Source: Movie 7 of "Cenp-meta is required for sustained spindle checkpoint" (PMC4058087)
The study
The authors film dividing neuroblasts in living third-instar Drosophila larval brains, wild type or lacking Cenp-meta (proposed homolog of vertebrate Cenp-E), to test what this protein does in chromosome segregation and in the spindle assembly checkpoint, which delays anaphase when kinetochores are not correctly attached to microtubules.

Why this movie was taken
It is the wild-type control for filming the checkpoint protein BubR1. One neuroblast expresses GFP-Rod (green, left panel), used here to follow kinetochores and judge anaphase onset (when sister kinetochores begin to separate), and RFP-BubR1 (red, middle panel); the right panel is the merge. No drug treatment is mentioned. Spinning disk confocal, maximum projections of seven 1 µm steps, one frame every 20 s for 5 min, at 21°C. No clock or scale bar is visible in the frames seen.

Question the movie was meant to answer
Where are the BubR1 and Rod signals in a wild-type neuroblast, and how does each behave over time during mitosis?

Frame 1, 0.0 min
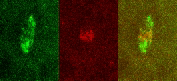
This neuroblast, a stem cell of the larval brain, is in mitosis with its chromosomes gathered at the spindle equator, so the frame probably catches late prometaphase or metaphase. Each sister chromatid carries a kinetochore that must bind microtubules from one pole. Kinetochores that are not properly attached recruit checkpoint proteins. BubR1 belongs to the mitotic checkpoint complex that restrains the APC/C, and so delays sister separation. Rod, part of the Rod-Zw10-Zwilch complex, recruits dynein and Mad1-Mad2 to kinetochores. In other work, once microtubules attach, dynein carries Rod off kinetochores along the fibres toward the poles, helping to silence the checkpoint.

The two proteins already occupy different places. RFP-BubR1 is confined to one compact cluster at the equator, as expected for the pooled kinetochores of congressed chromosomes. GFP-Rod overlaps it there but also extends well beyond it on both sides, tracing the kinetochore fibres toward the two poles, more strongly in one half-spindle. That pattern fits poleward Rod streaming on attached microtubules, although one frame cannot show movement. Sister kinetochores have not visibly separated. As the wild-type control, this cell should show how each protein behaves if anaphase begins, the baseline for judging cells lacking Cenp-meta.

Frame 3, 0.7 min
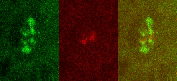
The cell still looks to be in metaphase, with its kinetochores held at the equator while Rod shifts along the spindle. At 0.3 min GFP-Rod lit up a bright row beside the equator in one half-spindle, next to part of the BubR1 signal, with a separate pool near that pole. By 0.7 min the row had dimmed to a few foci, while the polar pool remained, and smaller foci now face each other across a narrow equatorial gap. Those inner foci probably mark sister kinetochores, or the fibre ends beside them, pulled toward opposite poles. A kinetochore row that brightens and then empties fits a load of Rod being carried poleward by dynein, but frames 20 s apart cannot follow individual particles.

RFP-BubR1 has instead stayed at the equator, changing from a broad cluster into two patches that lie side by side across the spindle. Because they are not split toward the poles, they more likely reflect regrouping chromosomes than sister separation. Its summed signal is down by roughly a third, so some protein may have left attached kinetochores, though bleaching could also reduce it. The gap in Rod alone does not establish anaphase; the foci would need to keep moving apart.

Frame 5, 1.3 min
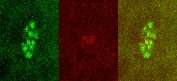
The neuroblast remains in metaphase, with Rod redistributing along a spindle of nearly constant length. By 1.0 min, GFP-Rod filled much of the stretch between equator and poles in both half-spindles. It has now broken up again into foci strung toward each pole, and the half-spindle that looked sparser between equator and pole is well populated. Its summed signal has risen by over 40% since 0.7 min. This fits fresh loads of Rod binding kinetochores and leaving along their fibres by dynein, as known from other work, though individual loads cannot be followed here. The gap between the two Rod sets is still narrow, so sister kinetochores have not begun to part.

RFP-BubR1 stays at the equator without following Rod poleward; in other work too, Rod streams to the poles whereas BubR1 does not normally shed from kinetochores this way (PMC3030593). Its two patches rejoined into one band and partly recovered at 1.0 min, but the band is now weaker than at any earlier time, at about half its starting signal. With Rod rising over the same interval, a general loss of focus is unlikely. BubR1 may be leaving kinetochores, with some contribution from bleaching.

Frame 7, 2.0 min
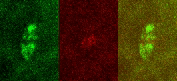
The neuroblast is still in metaphase, with Rod moving unevenly between kinetochores and poles. In one half-spindle, GFP-Rod has become a large bright pool at the pole, while the row of foci beside the equator has dimmed. In the other, Rod is spread as a mesh along the fibres, strongest near the equator and weaker at its pole. This fits dynein unloading Rod in bursts that differ between half-spindles, though focus shifts could contribute. The two inner Rod rows face each other across a clean gap whose width is still within the range seen since 0.3 min, and spindle length is unchanged, so the sister kinetochores are probably held under tension rather than parting.

RFP-BubR1 stays at the equator, largely between the Rod rows, and does not follow Rod poleward. It brightened at 1.7 min, while total Rod did not, then returned to a faint, tilted band. Such rebounds cannot come from bleaching, yet they sit on a downward trend: the equatorial signal is now only about half its starting value, before any visible sister separation. Attached kinetochores are therefore probably losing BubR1 during metaphase while keeping a reduced amount, with bleaching a possible part of the decline.

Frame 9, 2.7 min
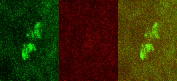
The neuroblast is probably entering anaphase: its two inner Rod rows are parting for the first time beyond their metaphase range. At 2.3 min the space between them had emptied but was scarcely wider than at 2.0 min; by 2.7 min it was roughly half as wide again, approaching twice its usual metaphase width, while the pole-to-pole extent of Rod had grown by about a tenth. Sister kinetochores are therefore likely being drawn poleward, as expected once APC/C activation lets separase cut cohesin. One more step apart would settle it, since the spindle axis has also tilted and could alter the projected gap.

GFP-Rod remains strong in both half-spindles, spread from the inner edges toward the poles, so kinetochore and fibre pools still cannot be cleanly separated. The bright polar pool seen at 2.0 min dispersed within 20 s, so it was transient.

RFP-BubR1 shrank to a weak equatorial patch by 2.3 min and is now a barely detectable haze. This drop is steeper than its metaphase decline, while the surrounding background hardly changed, so bleaching alone is a poor explanation. It fits BubR1 leaving kinetochores around anaphase onset, though the weak signal still calls for caution.

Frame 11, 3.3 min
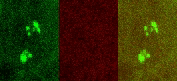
The neuroblast is now clearly in anaphase: the two Rod sets have kept moving apart, supporting an onset around 2.3 to 2.7 min. The gap between them nearly doubled by 3.0 min and widened again by 3.3 min. The outer extent of Rod grew by about a tenth over the same 40 s, a distance less than half of the gap's increase. Shortening of kinetochore fibres drawing sisters poleward (anaphase A) therefore probably supplies most of the separation, while spindle elongation (anaphase B) appears to contribute already, if the outer Rod edges follow the unlabelled poles.

At 3.0 min, three equator-facing Rod foci in one half-spindle joined a tail narrowing toward the pole, as expected for kinetochores on converging fibres. This set has since gathered into a compact mass, while the other keeps two small foci to one side, probably kinetochores at different positions. Rod is thus retained on the separating sets.

RFP-BubR1 is undetectable at 3.0 and 3.3 min, both at the equator and on either set. It went from a clear patch at 2.3 min to nothing within 40 s while the background stayed almost level, which bleaching would not readily produce. Release or dilution below detection as the checkpoint is switched off fits better.

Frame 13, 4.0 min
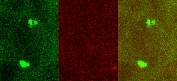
The neuroblast is completing poleward chromosome movement while its spindle elongates. From 3.3 to 3.7 min, the equator-facing edges of the two Rod sets retreated while their outer edges barely moved, so the sisters closed on the poles as kinetochore fibres shortened (anaphase A). By 4.0 min the outer edges had moved apart by roughly a tenth of the earlier span. Rod's outer extent is now about a third longer than in metaphase, so the slower growth since anaphase onset has probably given way to stronger pole separation (anaphase B), although the poles themselves are unlabelled.

Each Rod set has contracted, as expected when kinetochores converge near a pole. One has become a single bright mass, while the other remains a smaller, dimmer cluster of foci, perhaps holding less Rod or lying at a different depth. No Rod trail remains between the sets, so the Rod still visible lies with the kinetochores or the adjacent poles. Summed Rod is about a third lower than at 3.3 min, but its brightest parts reach the display limit, so true loss cannot be told from tighter packing.

RFP-BubR1 stays undetectable on both sets; a faint speck away from the spindle is not kinetochore signal. Its absence argues against renewed BubR1 recruitment despite persistent Rod.

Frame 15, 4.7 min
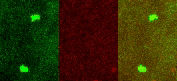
The neuroblast is now in anaphase B, driving the two sister sets apart by moving its spindle poles. The distance between the Rod masses grew in both 20 s steps, by about a quarter overall. Both sets moved outward as whole units, their outer edges passing well beyond the metaphase extent of Rod, which shortening kinetochore fibres alone could not produce. This strengthens the tentative reading at 4.0 min. Sliding of antiparallel midzone microtubules probably supplies much of the push, but microtubules are unlabelled here.

The set that was a dim cluster of foci became a compact mass by 4.3 min, nearly as bright as its partner. Its earlier weakness was therefore more likely spread or depth of kinetochores than less Rod. Rod remains concentrated on both sets, as known for Drosophila kinetochores through anaphase, although polar Rod cannot be separated here.

RFP-BubR1 stays undetectable on either set; the persistent speck off the spindle axis does not follow the chromosomes. Retained Rod is thus not accompanied by detectable BubR1.

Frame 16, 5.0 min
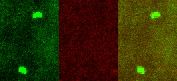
The neuroblast is still in anaphase B: over this 20 s step the two sister sets move about a tenth farther apart, close to the average pace since 4.0 min, so elongation has not visibly slowed. Both Rod masses shift outward while staying compact, as expected if kinetochores are already gathered near the poles and now travel with them. The axis between them also turns slightly, perhaps as the spindle pivots within the cell. Neither cleavage nor any size difference between the future daughters can be judged without a membrane marker.

GFP-Rod stays bright on both sets, with no trail between them, though display saturation could hide a modest loss. RFP-BubR1 remains undetectable on either set, and the off-axis speck has nearly vanished. In this control, then, BubR1 stays equatorial, declines unevenly to about half through metaphase and disappears around anaphase onset, whereas Rod shifts along the spindle and then persists with the separating sisters. Bleaching may add to BubR1's slow decline but does not readily explain its abrupt loss: in a Cenp-meta mutant cell from the same study, one BubR1 focus away from the main group stays visible for over 5 min.

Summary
Kinetochores without proper microtubule attachment recruit checkpoint proteins that delay anaphase; in other work, dynein carries Rod poleward along kinetochore fibres once they attach, whereas BubR1 does not normally shed this way (PMC3030593). This neuroblast was in late prometaphase or metaphase at 0.0 min and in metaphase until about 2.3 min. RFP-BubR1 stayed at the equator, falling unevenly to about half by 2.0 min, while GFP-Rod spread over both half-spindles and shifted between foci near the equator and pools near the poles, as expected for poleward streaming. The two inner Rod rows parted between 2.3 and 2.7 min, marking probable anaphase onset, and separation was unmistakable by 3.0 to 3.3 min. BubR1 faded to a haze by 2.7 min and was undetectable from 3.0 min. Up to 3.7 min the Rod sets mainly retreated from the equator (anaphase A), while their outer extent grew to about a quarter beyond its metaphase length, suggesting early elongation. From about 4.0 min both sets moved outward as units, their separation growing by roughly a third by 5.0 min (anaphase B). Rod stayed bright on both compact sets.

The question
The movie answers this partly: location is clear, mechanism is not. In metaphase (0.0 to 2.3 min), BubR1 forms an equatorial cluster or band, consistent with kinetochores, and does not visibly follow Rod toward the poles. It declines with partial rebounds at 1.0 and 1.7 min, drops sharply around anaphase onset (2.3 to 3.0 min) and remains undetectable on the separating sets through 5.0 min. Rod occupies the equatorial region and both half-spindles in metaphase, then persists on the sister sets throughout anaphase (3.0 to 5.0 min). Bleaching may add to the slow decline but does not readily explain the sharp drop: background barely changed, and in a Cenp-meta mutant cell from the same study one BubR1 focus lasted over 5 min while the main group's BubR1 faded. Individual Rod particles cannot be followed, kinetochore Rod cannot be separated from polar Rod late on, and display saturation prevents judging how much Rod is kept.

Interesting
First, Rod's distribution differed between half-spindles and changed within 20 s, including a bright equatorial row at 0.3 min and a transient polar pool at 2.0 min. Dynein may unload Rod in bursts. I am moderately sure of the pattern but unsure of the cause, because focus varies. Faster imaging with a pole marker, with and without dynein inhibition, would test it.

Second, BubR1 fell by about half before sisters visibly parted, with partial rebounds at 1.0 and 1.7 min. Kinetochores might shed BubR1 gradually as tension rises, with brief changes in attachment altering its binding. I am fairly sure of the decline, less so of the rebounds, with such a weak signal. Quantifying BubR1 per kinetochore alongside inter-kinetochore distance, with bleaching controls and FRAP, would help.

Third, one Rod set was compact at 4.0 min while the other was still a cluster of foci, becoming compact only by 4.3 min. The two half-spindles could gather kinetochores at different rates, perhaps linked to the neuroblast's asymmetric division. Confidence is low, since depth or projection could explain it. Many cells with centrosome and cortical polarity markers would show whether the lag favours one daughter.

